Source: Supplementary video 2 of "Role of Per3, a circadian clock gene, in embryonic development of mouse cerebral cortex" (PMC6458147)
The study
The authors knock down the clock gene Per3 in mouse cortical progenitors by in utero electroporation of an RNAi vector and test its role in neuron positioning, migration, and axon and dendrite growth.

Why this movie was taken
It is the knockdown half of a control/knockdown pair imaging living slices. Ventricular zone cells were electroporated at E14.5 with pCAG-EGFP plus pSuper-mPer3#1; coronal slices were made at E16.5 and imaged for about 20 h. Green is EGFP, marking electroporated cells and their progeny; unlabelled tissue is dark. Single panel, covering the upper intermediate zone (IZ) to lower cortical plate (CP). The printed clock (h:min:s) runs from 00:06:13 to 19:36:22, about 15 min per frame over 79 frames. White arrows mark selected cells. No scale bar in the frames. The knockdown assignment rests on the file's caption number; no label in the frames states the treatment.

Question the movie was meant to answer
How do the labelled cells move and what shapes do they take in the upper IZ and lower CP over this period?

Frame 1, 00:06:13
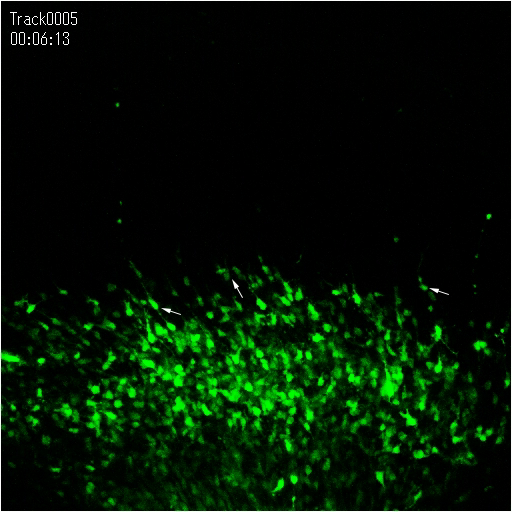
Projection neurons born in the ventricular zone, deep to this field, are travelling toward the pial surface. From other work, newborn neurons pause in the intermediate zone as multipolar cells, extending and retracting several short processes, then stabilise one pia-directed leading process and locomote along radial glial fibres (PMC4231986). The nucleus is thought to be pulled forward in steps by microtubule motors and actomyosin. The experiment asks whether losing Per3, by RNAi in the EGFP-marked cells, disturbs this switch or the locomotion that follows; the knockdown identity rests on the file's caption, and one frame cannot show an effect.

Two days after electroporation, most EGFP cells are still crowded in the upper intermediate zone, many with rounded or irregular, short-branched somata that suggest the multipolar stage, though packing hides fine processes. At the front, a minority have entered or are about to enter the cortical plate. The left arrowed cell has a spindle-shaped soma, a thin trailing process and a long process pointing pialward, the form of a locomoting neuron. A second slim body lies along that process two to three soma lengths ahead; it could be a dilation or another neuron on the same track. The plate beyond is almost free of labelled somata. The beaded threads crossing it are probably radial glial fibres that inherited EGFP, the likely track for these neurons.

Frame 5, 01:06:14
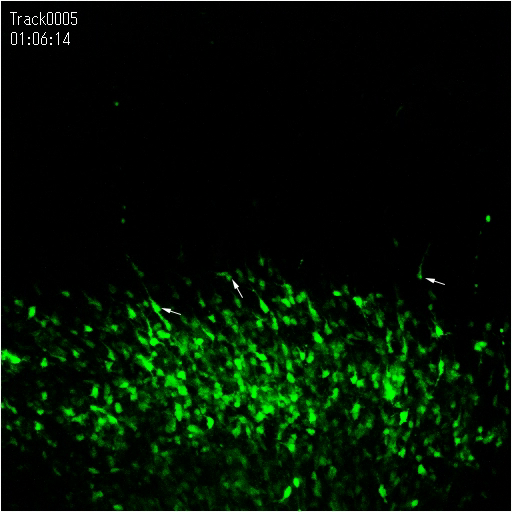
Several somata just below the front, irregular an hour ago, are now slender spindles with a process aimed at the pia, as expected when one neurite becomes the leading process and the multipolar stage ends. Neurons at the top of the intermediate zone are therefore polarising more than they are travelling. A small focus shift could exaggerate this in some cells.

The arrowed neuron on the right makes the clearest advance: its soma moves roughly one soma length pialward, mostly within the first half hour, then nearly stops while its leading process stays extended. That fits stepwise locomotion, in which the nucleus probably catches up with the process and then waits. The left arrowed neuron keeps its long leading process, with the slim second body still sitting on it, and neither moves much. At the central arrow, a sideways body lies against a rounder one, with at most a faint process toward the pia. This could be one unoriented multipolar cell or two overlapping cells.

The labelled front has hardly advanced. One hour without the control cannot separate a Per3 effect from normal pausing.

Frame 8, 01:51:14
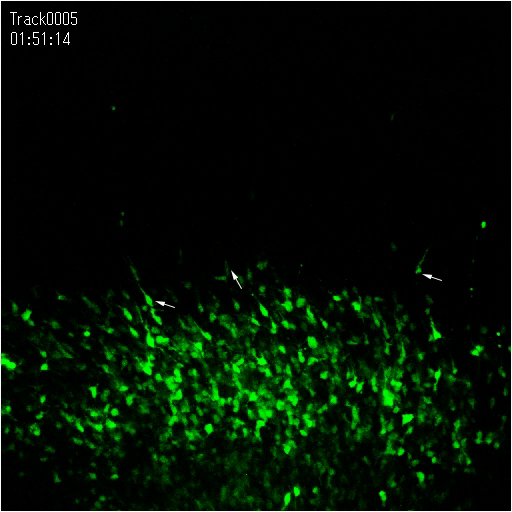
Two of the arrowed neurons take a locomotory step while the third emerges as a pialward spindle. The left neuron pauses with its leading process extended and seems to stretch along the migration axis, partly because the cell behind lies end to end with it. In the last 15 minutes its soma advances about two thirds of a soma length, opening a gap from that cell. The right neuron makes a similar jump earlier, then rests. Its leading tip hardly advances, so the process shortens and the nucleus has probably been drawn into it rather than the whole cell sliding forward. Slight slice drift toward the ventricle hides part of both steps.

At the central arrow, a thin upright process appears over the pialward edge of the sideways body and becomes a slim spindle, almost separate from it by the end, while the sideways body keeps its place and orientation. The arrowed neuron is therefore probably a second cell that was pressed against the sideways one, although a single cell choosing a new leading process is not excluded.

Most cells at the front stay put. These knockdown neurons can therefore still polarise and move their nuclei; whether they do so less often needs the control.

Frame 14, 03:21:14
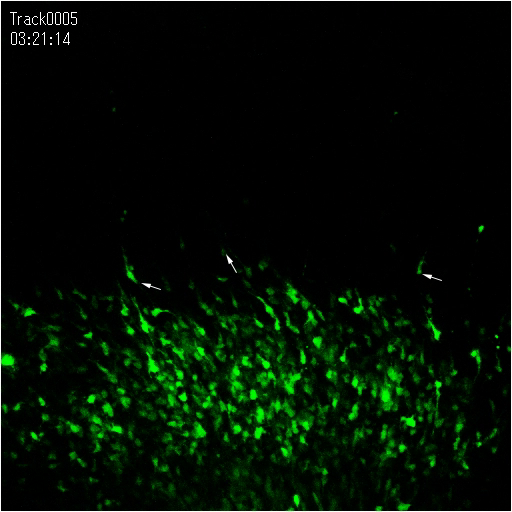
The left arrowed neuron has gone from single steps to more sustained locomotion. After pausing for about the first half hour, its soma moves pialward by roughly two soma lengths, faster toward the end, leaving the crowded front. Its leading tip advances much less, so the process ahead of the soma shortens as the nucleus probably moves into it. The slim body ahead rounds up and stays still beside the process until the soma draws level with it. It is therefore probably a second neuron being caught up, and some of the thickening near the soma is overlap. The cell behind advances by about one soma length along a similar path, perhaps sharing a glial track.

The central arrowed neuron, a faint spindle, moves pialward by about one soma length and leaves the sideways body behind. The right neuron stays paused for all 90 minutes.

Just below the front, one neuron lengthens its leading process while its soma hardly moves, and another reshapes a curved, sideways process. Some knockdown neurons can clearly locomote, but most remain in the intermediate zone; only the control can show whether that is abnormal.

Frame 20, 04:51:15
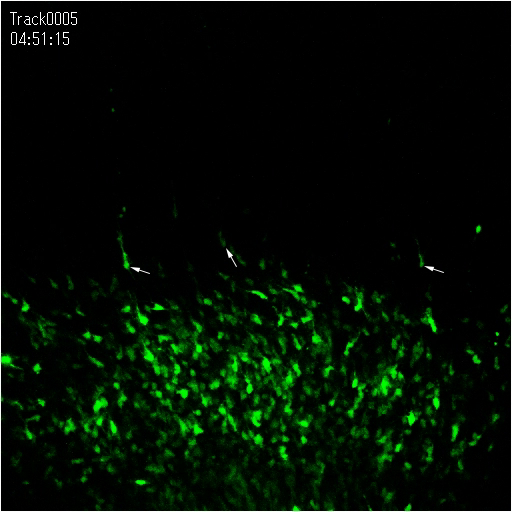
The leading neurons are now mostly extending their leading processes rather than moving their nuclei. The left arrowed neuron slows: its soma advances less than one soma length, mostly in the first 45 minutes, then nearly stops. A thin tip extends farther toward the pia, which fits the locomotion cycle, in which the process probably re-grips its track before microtubule motors and actomyosin pull the nucleus again. In the last half hour a swelling also moves forward along this process by about one soma length, out of the outline where the second body had merged with the soma. Some of the apparent lengthening is therefore probably that other neuron pulling ahead. The right neuron ends its long pause with a small soma step, and its process is longer and points in a new direction.

The central neuron creeps pialward as a slim spindle. A faint unmarked neuron between it and the left cell, if I have followed the same one, travels more than two soma lengths, so speed varies widely among knockdown cells.

Just below the front, one spindle advances but turns oblique, while the cell behind the left neuron keeps its soma almost still. Most labelled neurons remain in the intermediate zone.

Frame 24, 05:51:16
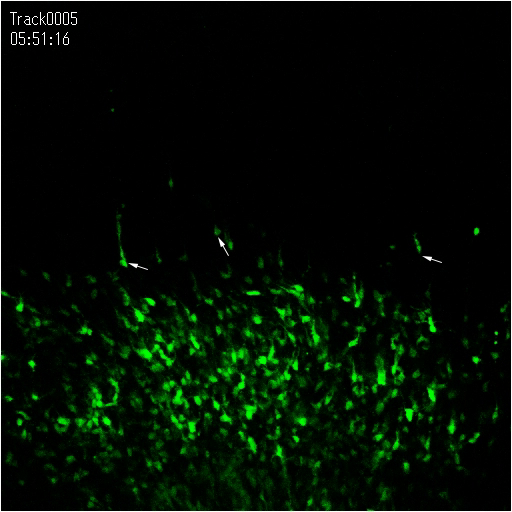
The small group leading into the cortical plate keeps locomoting, with each neuron at a different point in its cycle. The right arrowed neuron completes a clear nuclear step: its soma advances by more than one soma length while its leading tip gains little. The process therefore shortens, probably as the nucleus is drawn into it. The left neuron does the opposite, holding its soma nearly still beneath a long, continuous pialward process. Much of that length is a slim spindle-shaped body moving farther along the same line, so the process has probably not grown by the whole amount and a second neuron is pulling ahead on a shared track.

The central neuron creeps forward and rounds into a shorter body. The neuron just behind it gains more ground and nearly draws level, perhaps along a shared glial track. The faint unmarked neuron again travels over two soma lengths and is now farthest ahead.

Just below the front, one neuron extends a curved, sideways process and then withdraws it, while another remains tangential. Both have yet to settle on a pialward axis. Most knockdown neurons still lag in the intermediate zone; whether that delay comes from Per3 loss needs the control.

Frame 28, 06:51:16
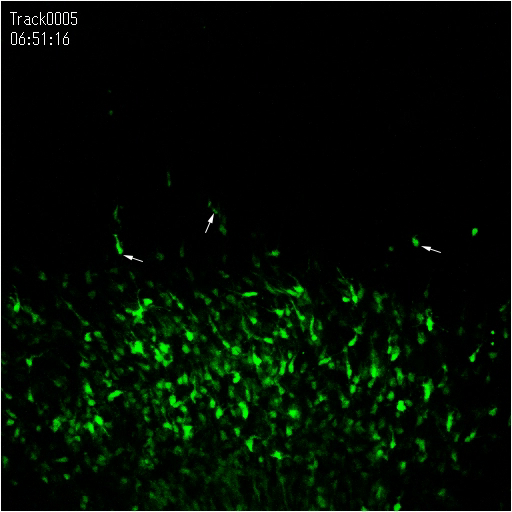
The knockdown neurons in the lower cortical plate again take turns stepping and pausing. The left arrowed neuron makes a nuclear step: its soma advances about one soma length, mostly in the first half hour, then stalls as its own leading process shortens to a hooked stub. A gap opens between this stub and the slim spindle ahead, so the two are now visibly separate neurons. The central neuron stays slender and faint, and makes its main jump around mid-interval; the neighbour that had nearly drawn level also advances but falls behind again. The right neuron barely moves and becomes compact, with its leading process shortened, so it may be resetting before extending again. The farthest neuron stretches into a thin spindle but nearly stops after its fast run.

In the upper intermediate zone, several neurons now show longer, oblique processes, and a branched cluster behind the left neuron extends thin processes in different directions. These probably reflect continuing polarisation, although clearer focus and overlapping cells may exaggerate it. A tangential neuron nearby stays tangential throughout, so reorientation toward the pia remains uneven.

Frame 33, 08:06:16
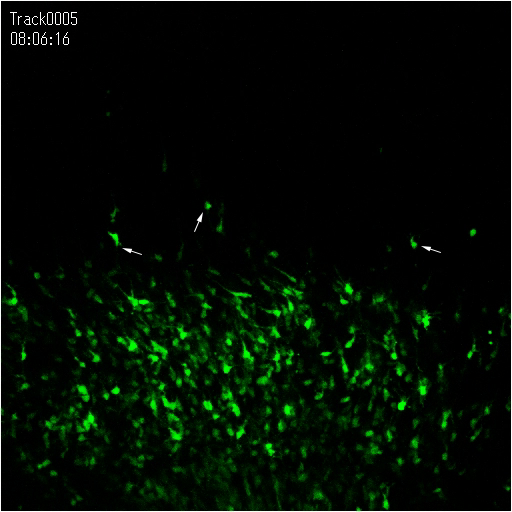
The lead neurons are mostly between long steps, while cells behind them continue to polarise. The left arrowed neuron inches forward by less than a soma length, mostly by mid-interval, as its spindle-shaped soma becomes shorter and broader, perhaps as the nucleus settles after its last move. The central neuron makes little net progress and rounds up; its stronger EGFP signal may partly be focus. Its neighbour stays nearly still, while a faint slim body on its pialward side draws ahead by almost a soma length. That body is more likely another neuron passing by than a new leading process. The right neuron remains paused. The farthest, faint neuron resumes migration, advancing by about one soma length.

In the upper intermediate zone, the neuron I described as tangential now sends a tapered process obliquely toward the pia, suggesting that reorientation was slow rather than absent. Deeper down, another neuron forms a pialward process above its soma. Nearer the front, a neuron's long process becomes prominent and then shortens as its soma creeps forward, although overlap makes this less certain. Two branched clusters stay in place, so the multipolar-to-bipolar transition remains uneven.

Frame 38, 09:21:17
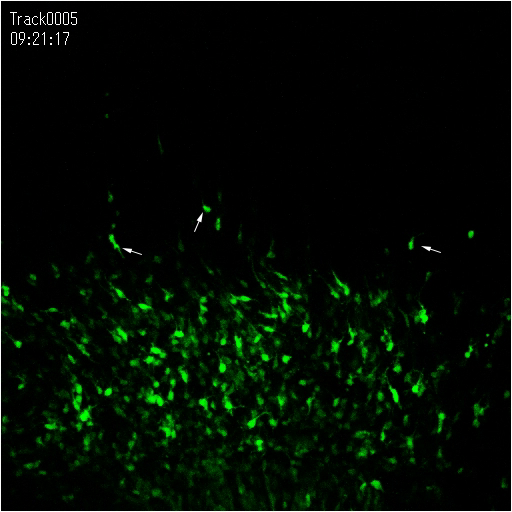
The multipolar-to-bipolar switch is the main activity now, while the arrowed neurons stay between nuclear steps. Just behind the left arrowed neuron, the branched cluster resolves into at least two cells. One becomes a spindle with a long oblique process and moves about one soma length pialward, so part of the apparent branching was overlap, not one multipolar cell. In another cluster, short, radiating processes give way to a compact soma with one thin pialward process, probably a neurite chosen as the leading process.

The left arrowed soma hardly advances but elongates, with a clear trailing process. The separate spindle ahead of it moves about one soma length pialward in 45 minutes, then stalls. The central neuron stays put, and the slim body beside it is now clearly detached from its neighbour. The right neuron narrows and regrows a thin process without soma movement. The farthest neuron gains one to two soma lengths, then thins. Polarisation thus continues in these knockdown cells without sustained locomotion following immediately.

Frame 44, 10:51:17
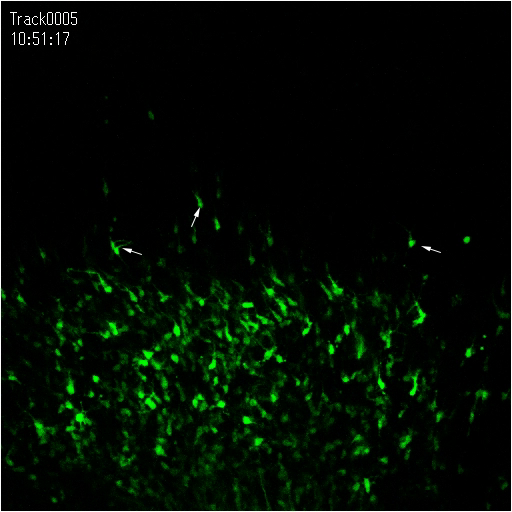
The left arrowed neuron remodels its leading process instead of stepping, while others move on. Its soma becomes compact and stays put once slice drift is allowed for; then, mainly in the last half hour, curved branches arch sideways from its pial end. In other work, migrating interneurons branch their leading process to sense guidance cues (PMC7642122), whereas projection neurons with disturbed polarity signalling, such as loss of Cdk5, can enter the plate with branched leading processes (PMC4231986). This branching may therefore be a search for a new grip or a failure to stabilise one process; nothing here separates them. The spindle ahead pulls farther away by about one soma length.

The central neuron stretches into a spindle by mid-interval and makes a pialward step of just under one soma length. The farthest neuron covers over two soma lengths, then slows and shortens. The right neuron gains little, but briefly forks its thin process.

Behind the front, a tangential neuron appears to turn pialward, and another extends a long process that bends tangentially. A few faint spindles newly appear at the plate's border, but most knockdown neurons, including a deep branched cell, remain behind.

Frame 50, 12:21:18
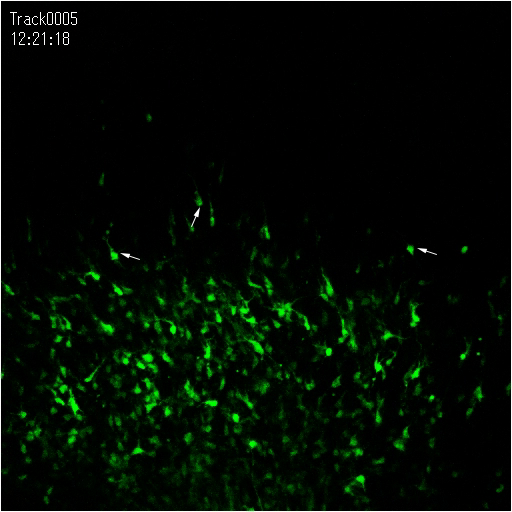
The left arrowed neuron probably re-selects its leading process. Its arched branches give way to short processes radiating from a compact soma around mid-interval, then to one thin process aimed at the pia, while its soma makes little net progress once ventricle-ward slice drift is allowed for. This supports a transient search for a new direction or grip, with a brief multipolar-like shape but no lasting return to that stage.

The spindle ahead gains about one soma length, nearly all in the first half hour, then stops. The central neuron advances only about half a soma length relative to the drifting plate, and its neighbour makes similar progress. The right neuron stays paused, and its process becomes hard to see.

Behind the front, the neuron with the long, bent process moves its soma obliquely along it as the process shortens, consistent with nuclear translocation off the radial axis. The deep branched cell elongates, forms a thick pialward process and advances about one soma length. Knockdown neurons therefore still polarise late, although most remain in the intermediate zone.

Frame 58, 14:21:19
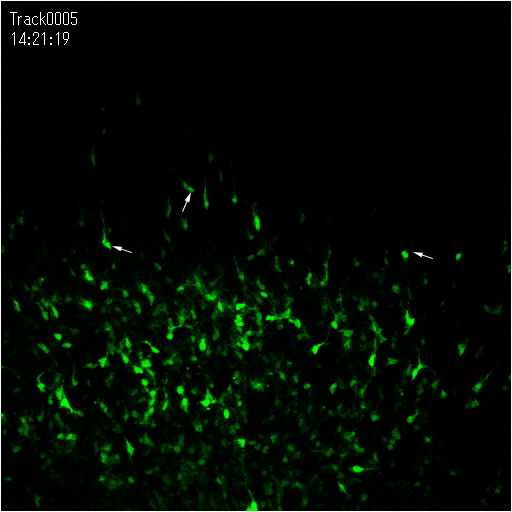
The arrowed left neuron returns to locomotion, supporting the idea that its branching was a temporary search for direction. Its soma first stretches along the migration axis, then advances, mostly in the second hour, and becomes compact beneath one long pialward process. Allowing for ventricle-ward drift, it gains nearly one and a half soma lengths.

The central neuron takes its step mainly in the first hour, then pauses and bends, with its leading process slanting sideways, perhaps realigning on its track. Its neighbour and the spindle ahead of the left neuron move about two soma lengths or more. The right neuron regrows a thin oblique process for about the first hour and a quarter without moving its soma, then withdraws it and rounds up, briefly showing a trailing process. It is thus still trying out processes, but this attempt fails to start a nuclear step.

Behind the front, a neuron swaps its curved process for a forked one while its soma barely moves, and a large, deep, elongated cell broadens and shows several processes. Polarisation therefore seems unstable in some knockdown cells, although overlap and focus could contribute. Most remain in the intermediate zone.

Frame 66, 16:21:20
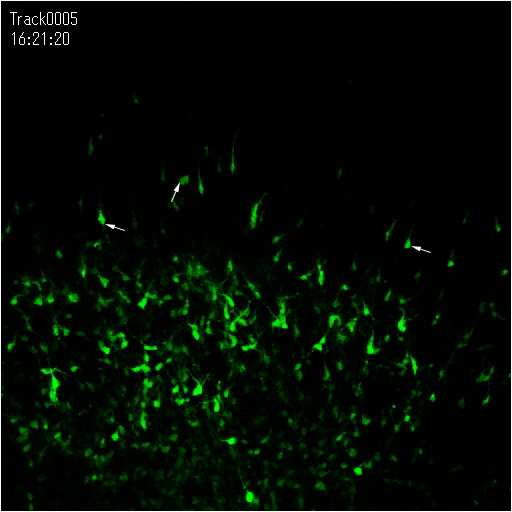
Two arrowed neurons regain movement after pauses as a third loses its orientation. The right neuron rounds only briefly: after about half an hour it sends out a thin curved process that lengthens sideways, its soma slides into that process, and a second process then forms toward the pia as the first retracts. By the end it is a tapered, pia-directed cell that has advanced at least one soma length. The left neuron gains about two soma lengths, fastest in the middle, and its long leading process shortens to a stub as the nucleus probably moves into it. The central neuron moves about one soma length once plate drift is allowed for, while its slanted process bends and withdraws, then rounds up; its dimming may be focus. A neighbour travels about three soma lengths behind a long leading process.

In the intermediate zone, one cell replaces a forked process with a single oblique one, and its soma follows along it. The large deep cell elongates beneath a sideways body with processes of its own, which could be a split in its process but is more likely a separate, tangential neuron. Another cell repeatedly swaps processes without travelling. Selecting one leading process seems to gate movement; whether Per3 loss slows that needs the control.

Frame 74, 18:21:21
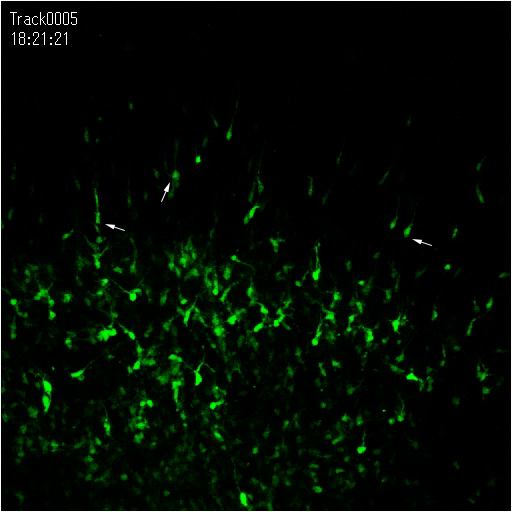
The left and right arrowed neurons keep or regain pialward polarity, while the central one stays uncertain. The left neuron's soma makes no net progress after its long run; late in the interval it narrows and regrows a long leading process, probably re-gripping its track before the next nuclear pull. The central soma stays rounded and gains only about half a soma length. A thin pialward process now lies beside it, but a fainter neuron climbing from behind draws level along the same line, so the process may belong to that cell. The right neuron advances just over one soma length, mostly in the first hour. Two other neighbours of the central cell travel about two soma lengths or more; one rounds up without a visible process. More spindles now occupy the lower plate.

In the intermediate zone, a tangential neuron extends a long process that turns from sideways to oblique, then its soma follows nearly sideways by one to two soma lengths in 45 minutes. Strong nuclear translocation can therefore occur off the radial axis. Another neuron replaces its fork with a curved process, creeps forward, then branches again. The large deep cell now shows two bodies, so it was perhaps two overlapping cells; no division is resolved. Most knockdown neurons still lag.

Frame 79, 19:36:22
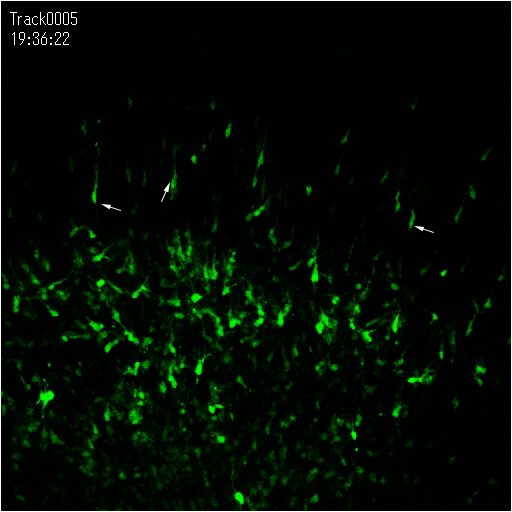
The left arrowed neuron completes the cycle I anticipated. With its leading process rebuilt, its soma advances over one soma length in the first half hour, then stalls while the process stays long, as if the nucleus was pulled forward on a re-gripped track. The central neuron seems to stretch into a spindle, but it overlaps the neighbour that drew level, so this shape may be two cells. The right one gains about one soma length beneath a kinked process, and its neighbour advances farther.

In the intermediate zone, the neuron that had moved sideways now follows its long oblique process by about three soma lengths and the process shortens. A forked neuron reduces to one main process, with little movement. The large deep cell rounds into one compact body with short processes, so its two bodies were perhaps one neuron with a swelling, though overlap remains possible.

After about 20 hours, more spindles occupy the lower plate, but only about a third of the labelled area lies beyond the starting front, against about two thirds in the study's control slice. Plate landmarks here have sunk three to four soma lengths toward the ventricle, unlike one in the control, so part of this lag is tissue movement. These presumed Per3-knockdown neurons can polarise and locomote; one slice of each kind cannot prove that Per3 loss delays them.

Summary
Newborn projection neurons leave the upper intermediate zone by choosing one neurite as a leading process, then moving toward the pia in steps. In other work, they locomote along radial glial fibres (PMC4231986) and microtubule motors and actomyosin pull the nucleus after the process; neither fibres nor motors are labelled here. At 00:06 most EGFP cells were crowded behind an almost empty cortical plate. By 04:51 a few spindles led the way, alternating process extension with nuclear steps. The left arrowed neuron caught up with a slim body on its own track, which then pulled ahead and was clearly a separate neuron by 06:51. From about 06:51 to 12:21, cells behind them polarised slowly, while the left neuron stalled, branched and re-selected a process. It resumed locomotion by 14:21. The right neuron tried and withdrew a process by 14:21, then made a new one and moved by 16:21. The central neuron withdrew its slanted process by 16:21; a later pialward process may belong to an overlapping cell. By 19:36 all three arrowed somata lay nearer the pia and many more spindles occupied the lower plate, but most of the labelled area remained behind the starting front.

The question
The movie largely answers the descriptive question. Cells in the lower plate are mainly bipolar spindles that move pialward in irregular steps with long pauses (03:21, 05:51, 14:21, 19:36). During pauses they can round up or branch. In the upper intermediate zone, cells are rounded, branched or obliquely bipolar; they repeatedly extend, swap or withdraw processes, and some somata move off the radial axis (12:21, 18:21). Against the study's control slice, fewer cells advance: about 35% of the labelled area ends beyond the starting front, against about 67%. However, plate landmarks in this slice sink three to four soma lengths toward the ventricle, while a control landmark stays level. Moving the reference line down by two to three soma lengths raises the knockdown value to about 50–60%, so the lag is partly tissue movement. Forked leading processes and many-branched cells also appear in the control, so these shapes alone do not mark the knockdown. One slice of each kind, with crowding and focus changes, cannot prove that Per3 loss causes the delay, and without a scale bar true speeds are unknown.

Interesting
First, the left neuron branched and made no net progress, then rebuilt one process and migrated (10:51 to 14:21). The right neuron likewise withdrew one process and turned through a sideways one before moving (14:21 to 16:21). Locomoting cells may keep a reversible search programme. I am fairly sure of the sequences, but not their cause. Labelling radial fibres and centrosomes would test whether lost grip precedes branching.

Second, one intermediate-zone neuron followed its process first nearly sideways and then obliquely, moving about four to five soma lengths in all (18:21, 19:36). Nuclear pulling may therefore work before radial guidance is established. I am fairly confident of the path, because the cell can be followed frame by frame. Sparse nuclear labelling in three dimensions, with labelled glia and axons, could identify the track.

Third, neighbouring EGFP cells differed greatly in progress, and many spindles entered the plate late. This could reflect uneven Per3 depletion, different birth times or normal variation. The differences are clear, but the explanation is speculative because EGFP does not report Per3. Post-imaging Per3 measurement in tracked cells, birthdate labelling and rescue with RNAi-resistant Per3 could separate these.

